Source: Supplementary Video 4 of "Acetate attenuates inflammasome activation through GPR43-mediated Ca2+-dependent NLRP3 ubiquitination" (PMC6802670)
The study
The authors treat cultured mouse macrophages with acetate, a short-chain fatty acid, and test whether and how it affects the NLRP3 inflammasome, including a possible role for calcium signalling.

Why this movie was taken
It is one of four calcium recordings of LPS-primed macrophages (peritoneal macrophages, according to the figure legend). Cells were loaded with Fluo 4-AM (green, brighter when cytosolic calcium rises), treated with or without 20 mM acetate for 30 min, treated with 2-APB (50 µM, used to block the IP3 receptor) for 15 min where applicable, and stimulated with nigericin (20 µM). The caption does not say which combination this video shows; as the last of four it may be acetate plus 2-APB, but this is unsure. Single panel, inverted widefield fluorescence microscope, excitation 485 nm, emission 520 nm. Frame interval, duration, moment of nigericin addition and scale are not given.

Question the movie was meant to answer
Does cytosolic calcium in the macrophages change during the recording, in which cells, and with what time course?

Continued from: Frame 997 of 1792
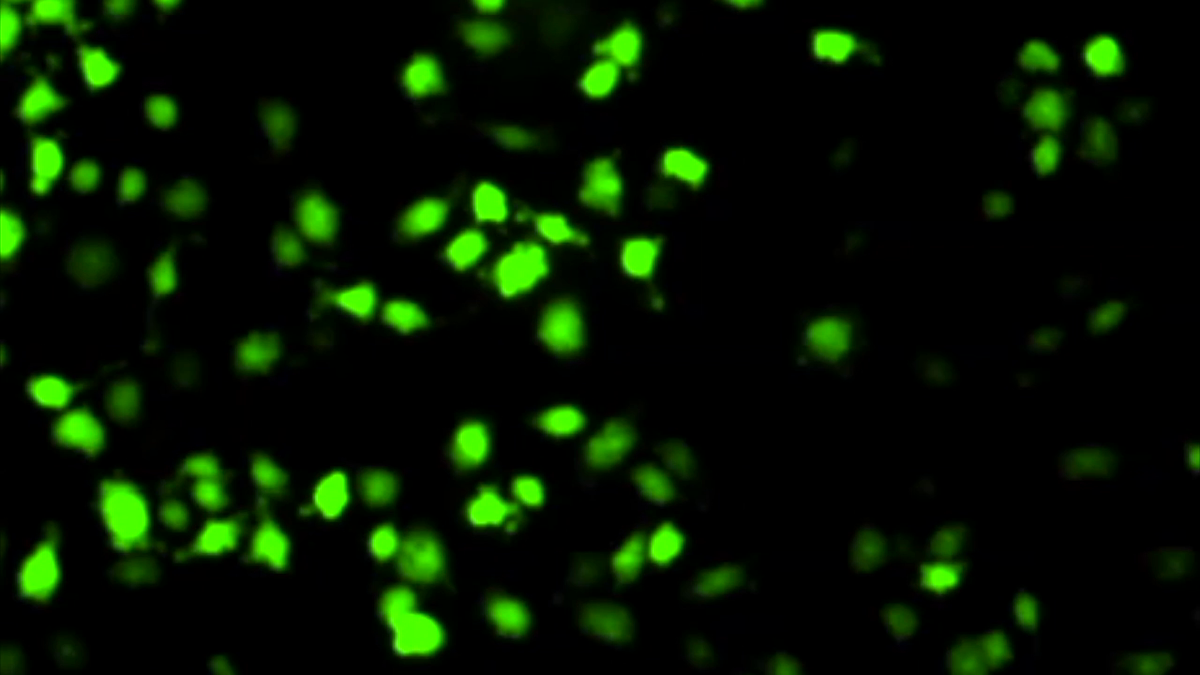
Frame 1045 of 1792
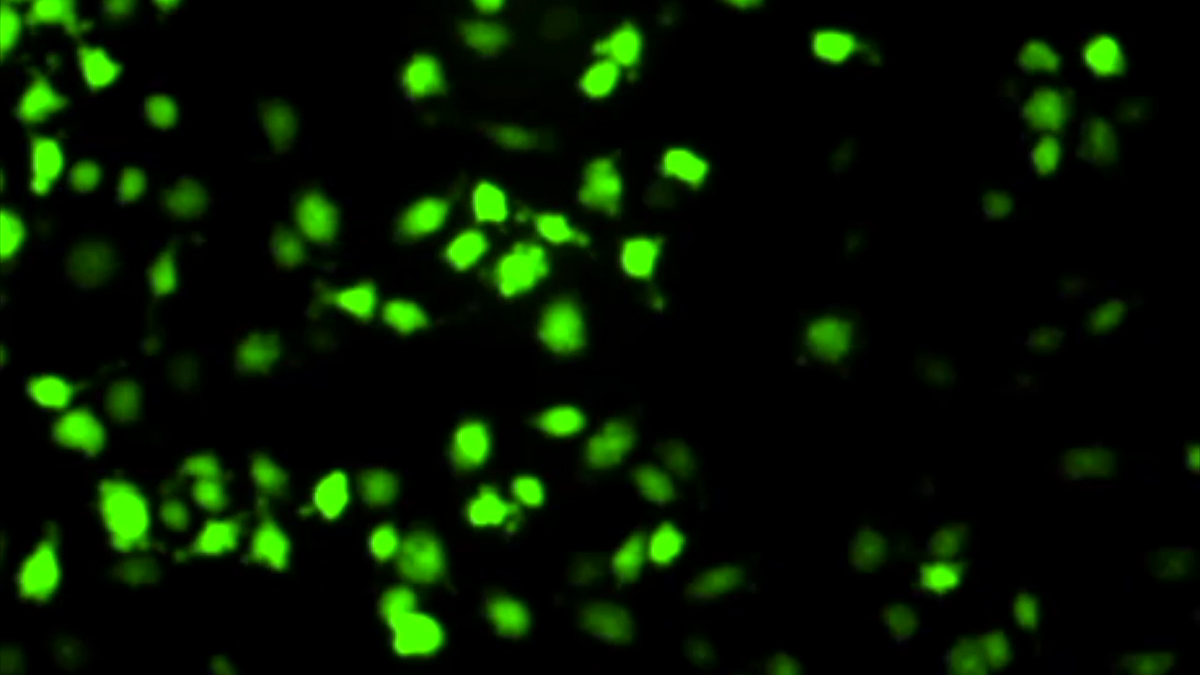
The large lobed macrophage in the central cluster has turned from brightening to dimming. Its bumps separate into distinct knobs with dimmer clefts between them, and its saturated core shrinks from over half of the cell to less than half. It is probably blebbing, with dye beginning to leave through a permeable membrane; thinning or a modest calcium fall could look the same at this stage. It does not balloon or lose its signal abruptly.

It is not alone. The small cell across the cell-free gap that fell abruptly has now almost vanished, and the small dim cell below the angular one continues to fade. The crescent-shaped cell, the isolated cell beside the gap and the cell at the open space decline by about a tenth each. Most other cells, including the lobed cell's close neighbours, keep their signal, which argues against uniform bleaching and points to separate failures at different times after nigericin.

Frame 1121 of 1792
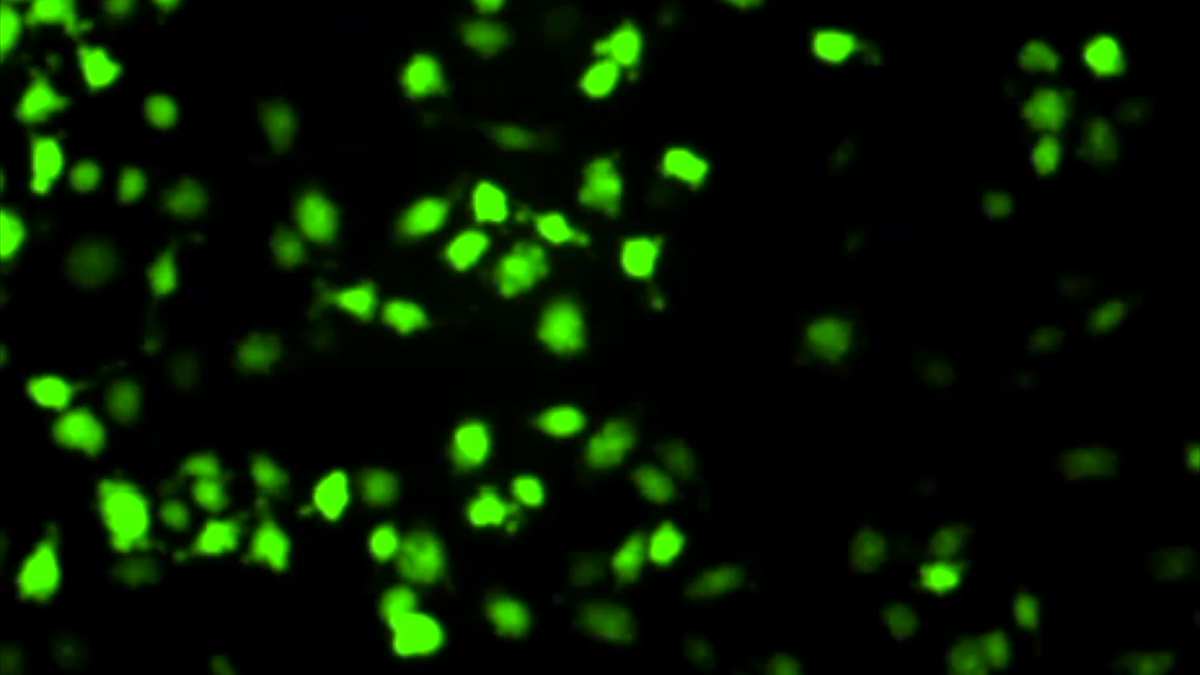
The large lobed macrophage in the central cluster is losing Fluo-4 signal steadily. Its saturated core breaks up and almost disappears, leaving a knobbed body whose outline keeps about the same size, so thinning now looks less likely. The more probable reading is blebbing with slow dye leakage through a permeable membrane, as in an early lytic or otherwise damaged cell. A faint haze also appears in the medium around and below it but not in the empty gap farther away, as released dye would give, although scattered light could contribute. Calcium would also enter such a cell, but dye escape could outweigh that rise; only a membrane-integrity dye would show pores.

The loss is not confined to this cell. The isolated cell beside the cell-free gap and the cell at the open space fall by nearly a fifth, the crescent-shaped cell across the gap also fades, and the tapered cell to the lower left begins to dim. The close neighbours keep their signal, so each failure seems local and asynchronous.

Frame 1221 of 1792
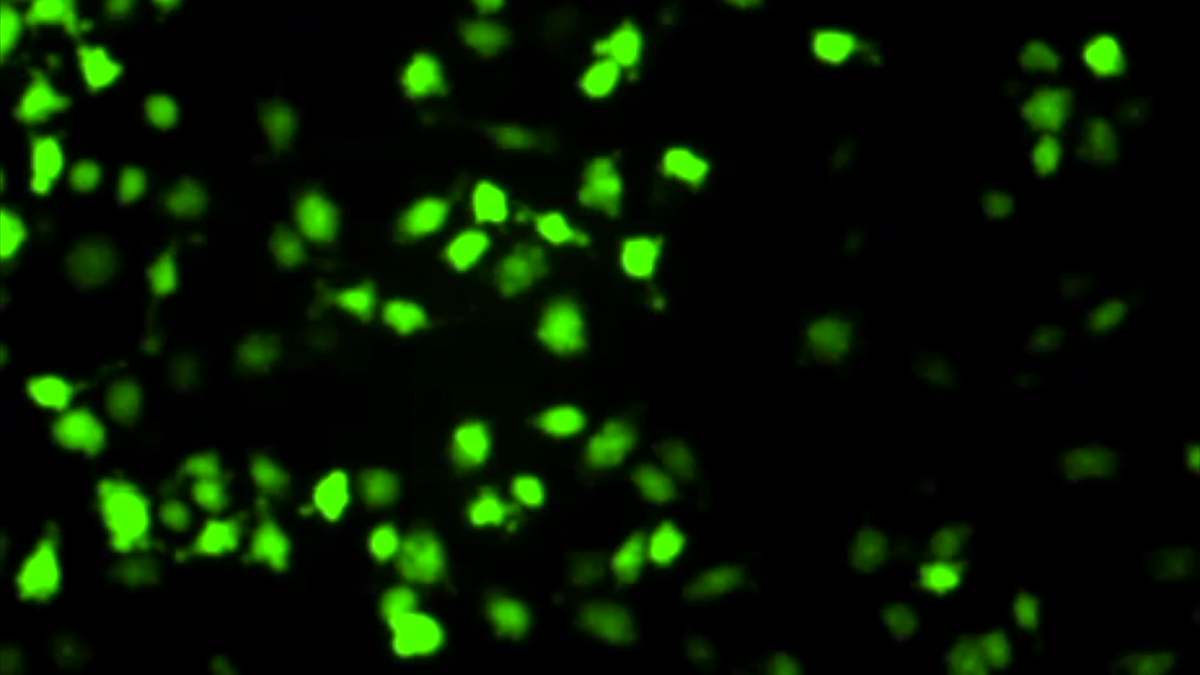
The lobed macrophage in the central cluster keeps losing Fluo-4 signal without rebound and is now dimmer than the bright cells around it. Its knobbed outline neither shrinks nor balloons, and the haze in the open space below it strengthens, both favouring dye escaping into the medium. In other macrophages, small dyes cross gasdermin D pores at rates set by their size, before overt lysis (PMC5682879), so a slow loss would fit such pores. None is visible here, and other damage could also produce blebs. If the membrane is open, calcium would flood in, so the falling signal would mean dye loss rather than calcium recovery.

Other cells are following. The tapered cell to its lower left loses about a seventh and its saturated core contracts, an angular cell in the lower-left cluster starts to fade, and the isolated cell, the cell at the open space and the crescent-shaped cell each lose about a fifth. Most of the rest hold their raised calcium signal, and no wave links the failures.

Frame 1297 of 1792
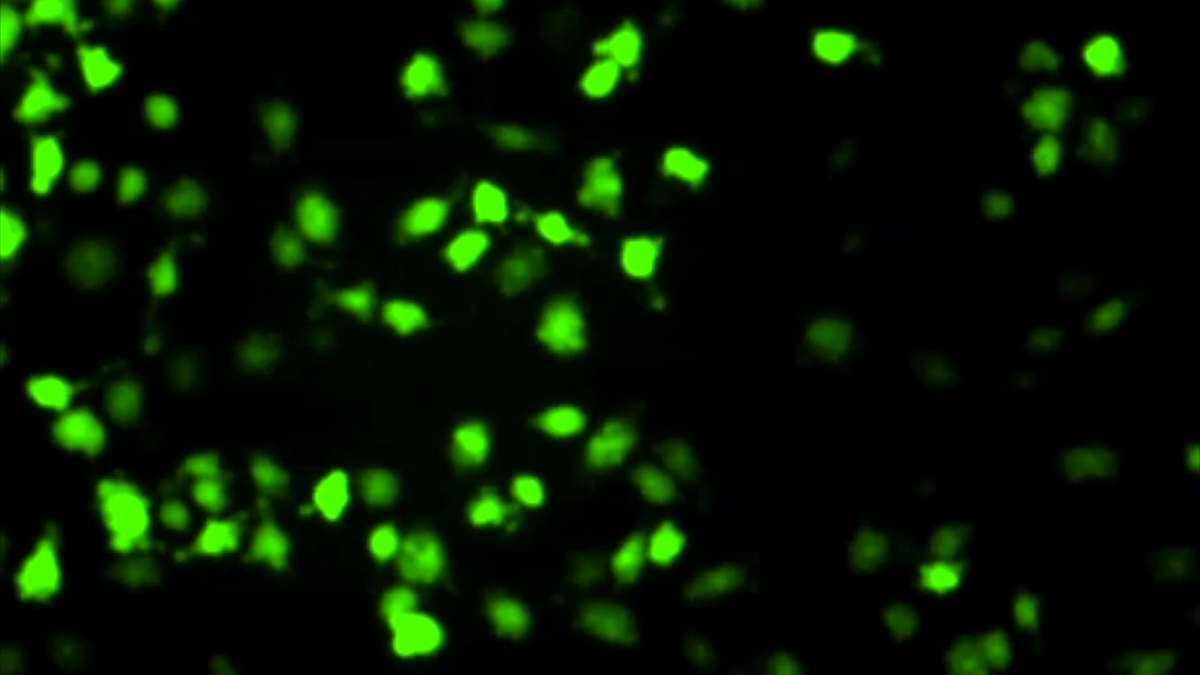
The lobed macrophage in the central cluster keeps losing Fluo-4 signal without rebound and has now fallen to the level of the dim cells, although its body stays about the same size. The decline is gradual, which fits dye draining through a damaged membrane rather than sudden rupture. A brighter patch remains inside, probably dye held in organelles or a thicker region.

The tapered cell to its lower left is now clearly failing as well: it loses more than a fifth, and the last of its saturated centre disappears while its outline holds. An angular cell in the lower-left cluster loses nearly as much. A rounded cell and an angular one in the lower group each slip by about a tenth. The large rounded neighbour looks knobbier but keeps its signal, so surface change does not always bring dye loss.

Most of the other cells stay bright, which argues against bleaching and supports asynchronous, cell-by-cell damage after nigericin.

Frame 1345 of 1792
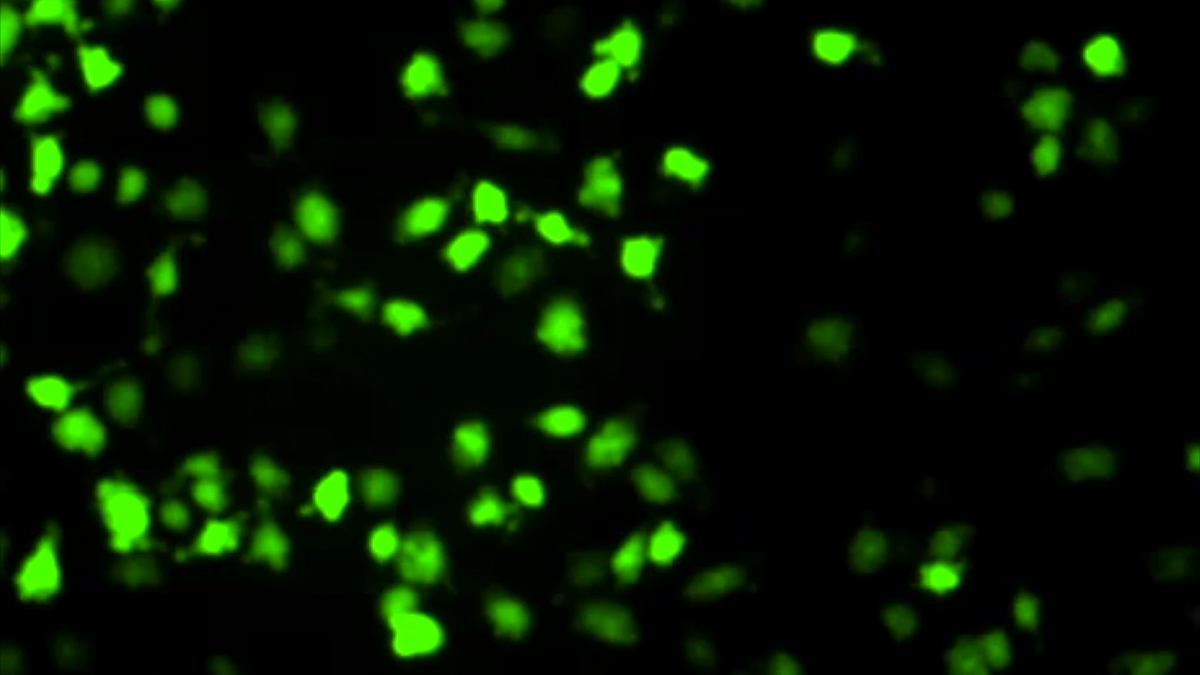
The lobed macrophage in the central cluster loses about another fifth of its remaining Fluo-4 signal and persists as a faint body of about the same size with a small brighter patch inside. In absolute terms its loss is slowing, as expected if dye drains through a permeable membrane and little is left. Calcium returning to a low resting level would also flatten out, so the curve alone does not settle it.

The tapered cell to its lower left loses a fifth as well and has fallen to about half its peak, so a second failure in this region is clear. The angular cell in the lower-left cluster and a rounded and an angular cell in the lower group continue down by roughly a tenth each. The large rounded neighbour keeps its uneven margin and its signal.

Most macrophages still hold the raised level they reached after nigericin, and none brightens or spikes. Failure is spreading through a minority of cells, one at a time.

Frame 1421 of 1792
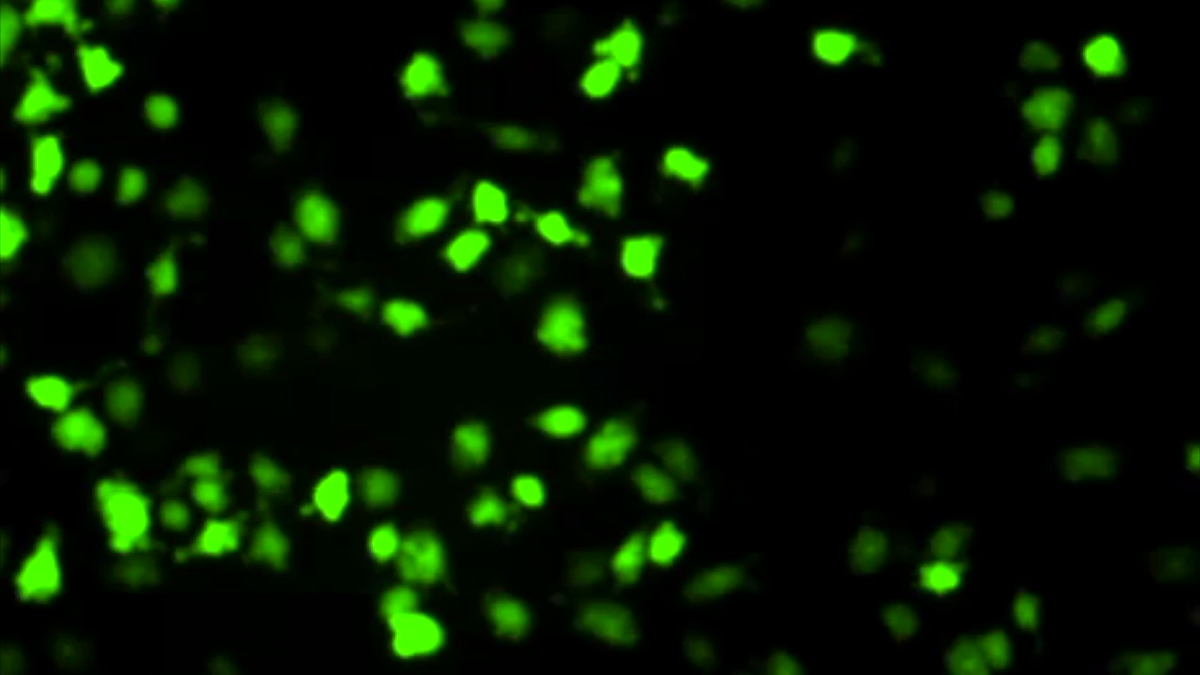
Most macrophages hold the raised calcium signal they reached after nigericin, while about one in ten keeps fading. The lobed cell in the central cluster loses another quarter of what remained and has sunk below its own level before nigericin. A cell merely pumping its calcium back to rest should level off near that starting signal, so this favours dye loss.

The tapered cell to its lower left falls fastest among the still-bright failures, losing more than a quarter while keeping its outline. A rounded cell in the lower group loses a fifth, and the angular cells of the lower group and lower-left cluster fall by about a seventh to a sixth. Their declines start at different times and run at different speeds, as independent membrane failures would. Slow calcium clearance remains possible in those still above their starting level.

The large rounded neighbour keeps its signal, and no spike or wave accompanies the losses.

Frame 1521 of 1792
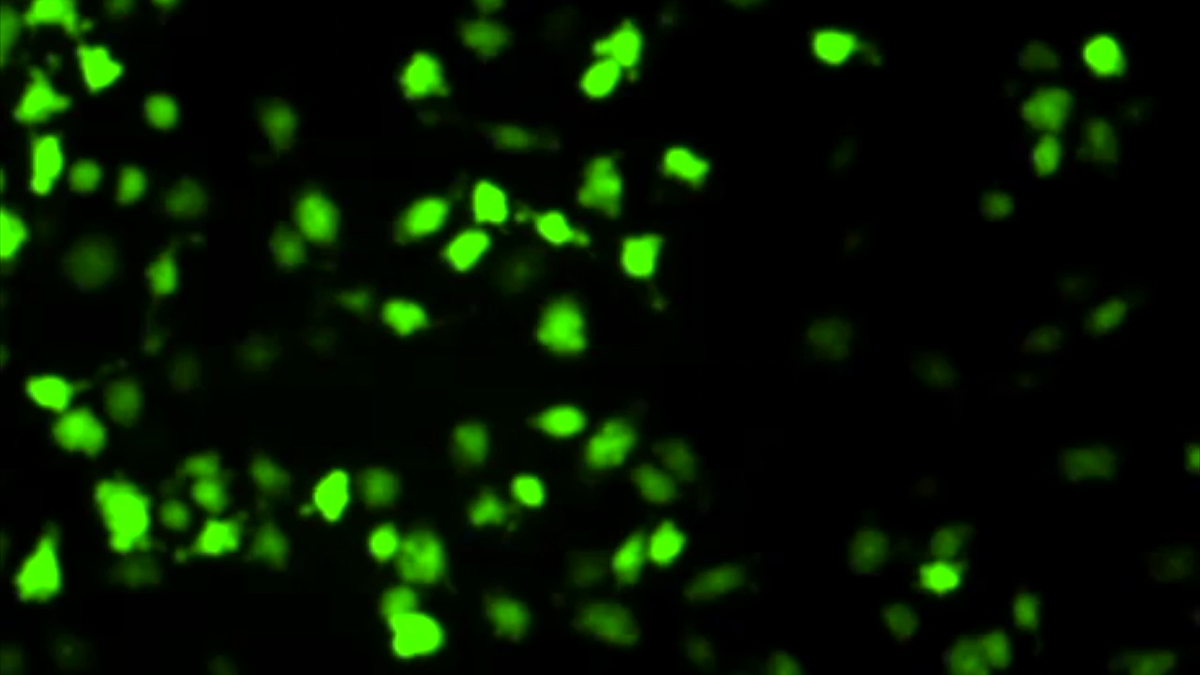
The tapered macrophage to the lower left of the lobed one is well into its Fluo-4 loss: it falls by more than a quarter again and now shows only about its starting, pre-nigericin level. Its body fades gradually and without rebound, while the brighter cell beside it keeps its signal, so bleaching or a display change is unlikely. It shows no clear swelling, so a return to resting calcium cannot yet be told from dye leakage.

The same slow fall runs on in a rounded and an angular cell of the lower group, an angular cell in the lower-left cluster, and the isolated cell beside the cell-free gap. The lobed cell is a faint remnant that dims only a little in absolute terms, as expected when little dye is left to escape.

The large rounded neighbour holds its signal, so damage is not visibly passed on. Most macrophages stay on the raised plateau that followed nigericin, and none brightens or spikes.

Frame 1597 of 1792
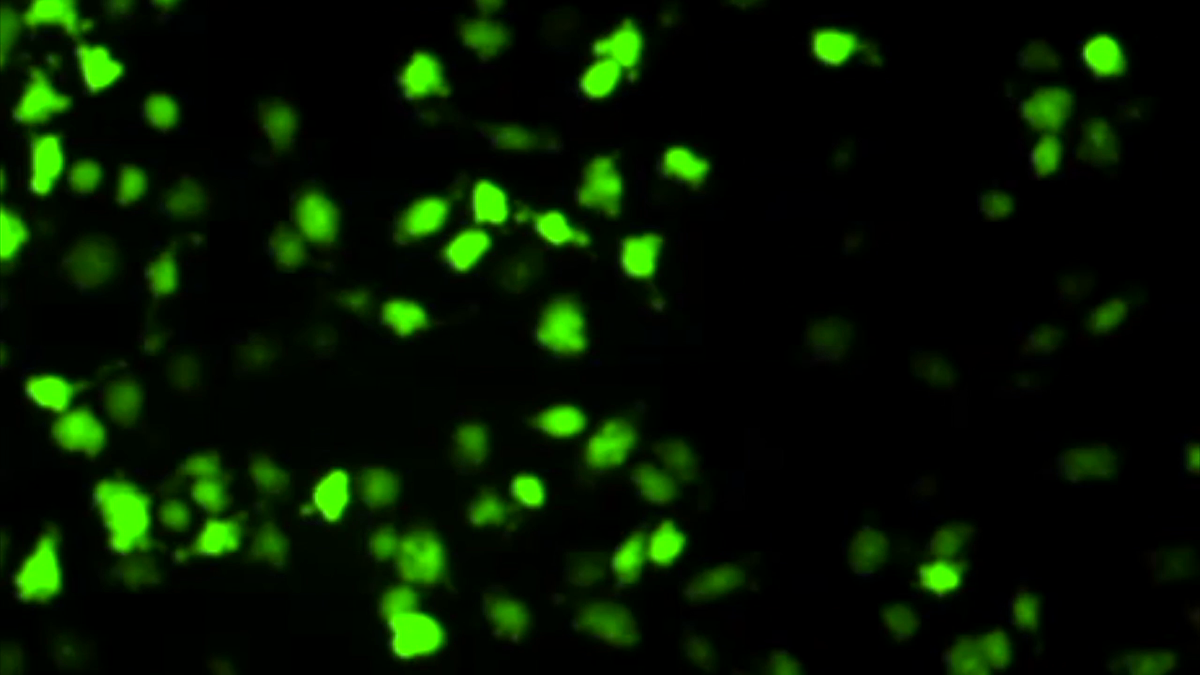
Another macrophage, the small rounded cell pressed against a larger mottled one in the lower cluster, is now rapidly losing Fluo-4 signal. After a long bright plateau its saturated centre shrinks and disappears, and the cell loses about half its signal, without rebound. This is quicker than in the lobed cell, as dye draining from a smaller volume might be, although saturation hides when each loss began. The outline stays about the same size with no clear blebs or swelling, so detachment or abrupt bursting is unlikely. Dye escape through a permeable membrane remains my preferred reading, but pumps clearing a high calcium level would look similar at this stage.

The mottled neighbour keeps its signal despite contact, so neither calcium nor damage visibly passes across. Several slower losses continue elsewhere, including the tapered cell and the angular cell beside the bright oval one. Such late, scattered failures fit delayed nigericin toxicity acting cell by cell, although sporadic death in culture could contribute. Most other cells keep their raised signal.

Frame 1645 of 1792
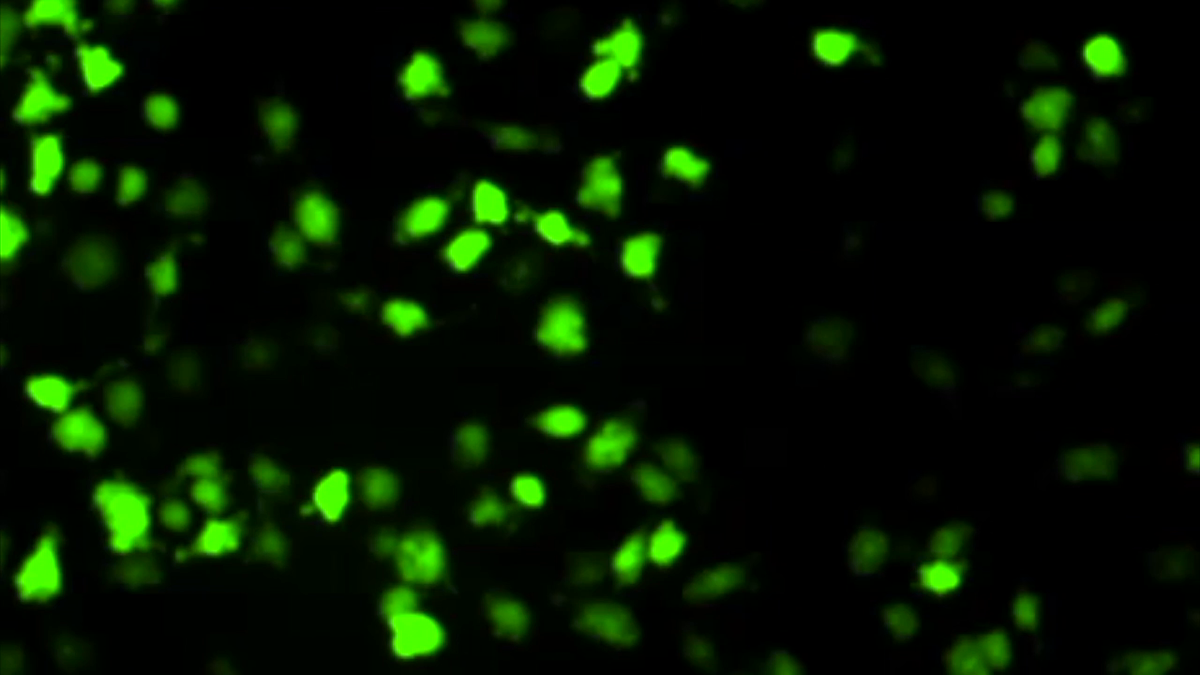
The small rounded macrophage against the mottled cell continues to lose Fluo-4 signal, falling without rebound to about a third of its plateau. Its decline slows toward the end, as expected when dye drains through a permeable membrane and little is left to escape, though calcium clearance would also slow. Its outline neither balloons nor collapses, so there is no visible burst, and only a membrane-integrity dye could show pores.

The mottled neighbour keeps its signal, so the failure still does not spread by contact. The angular cell beside the bright oval one in the lower group loses another tenth and is now well below half its peak. The rounded cell above it and the angular cell in the lower-left cluster also keep falling, while the bright oval cell between these failures stays unchanged. The fate of each cell is therefore set largely by its own state.

Most other macrophages hold the raised level reached after nigericin, with no spike or wave.

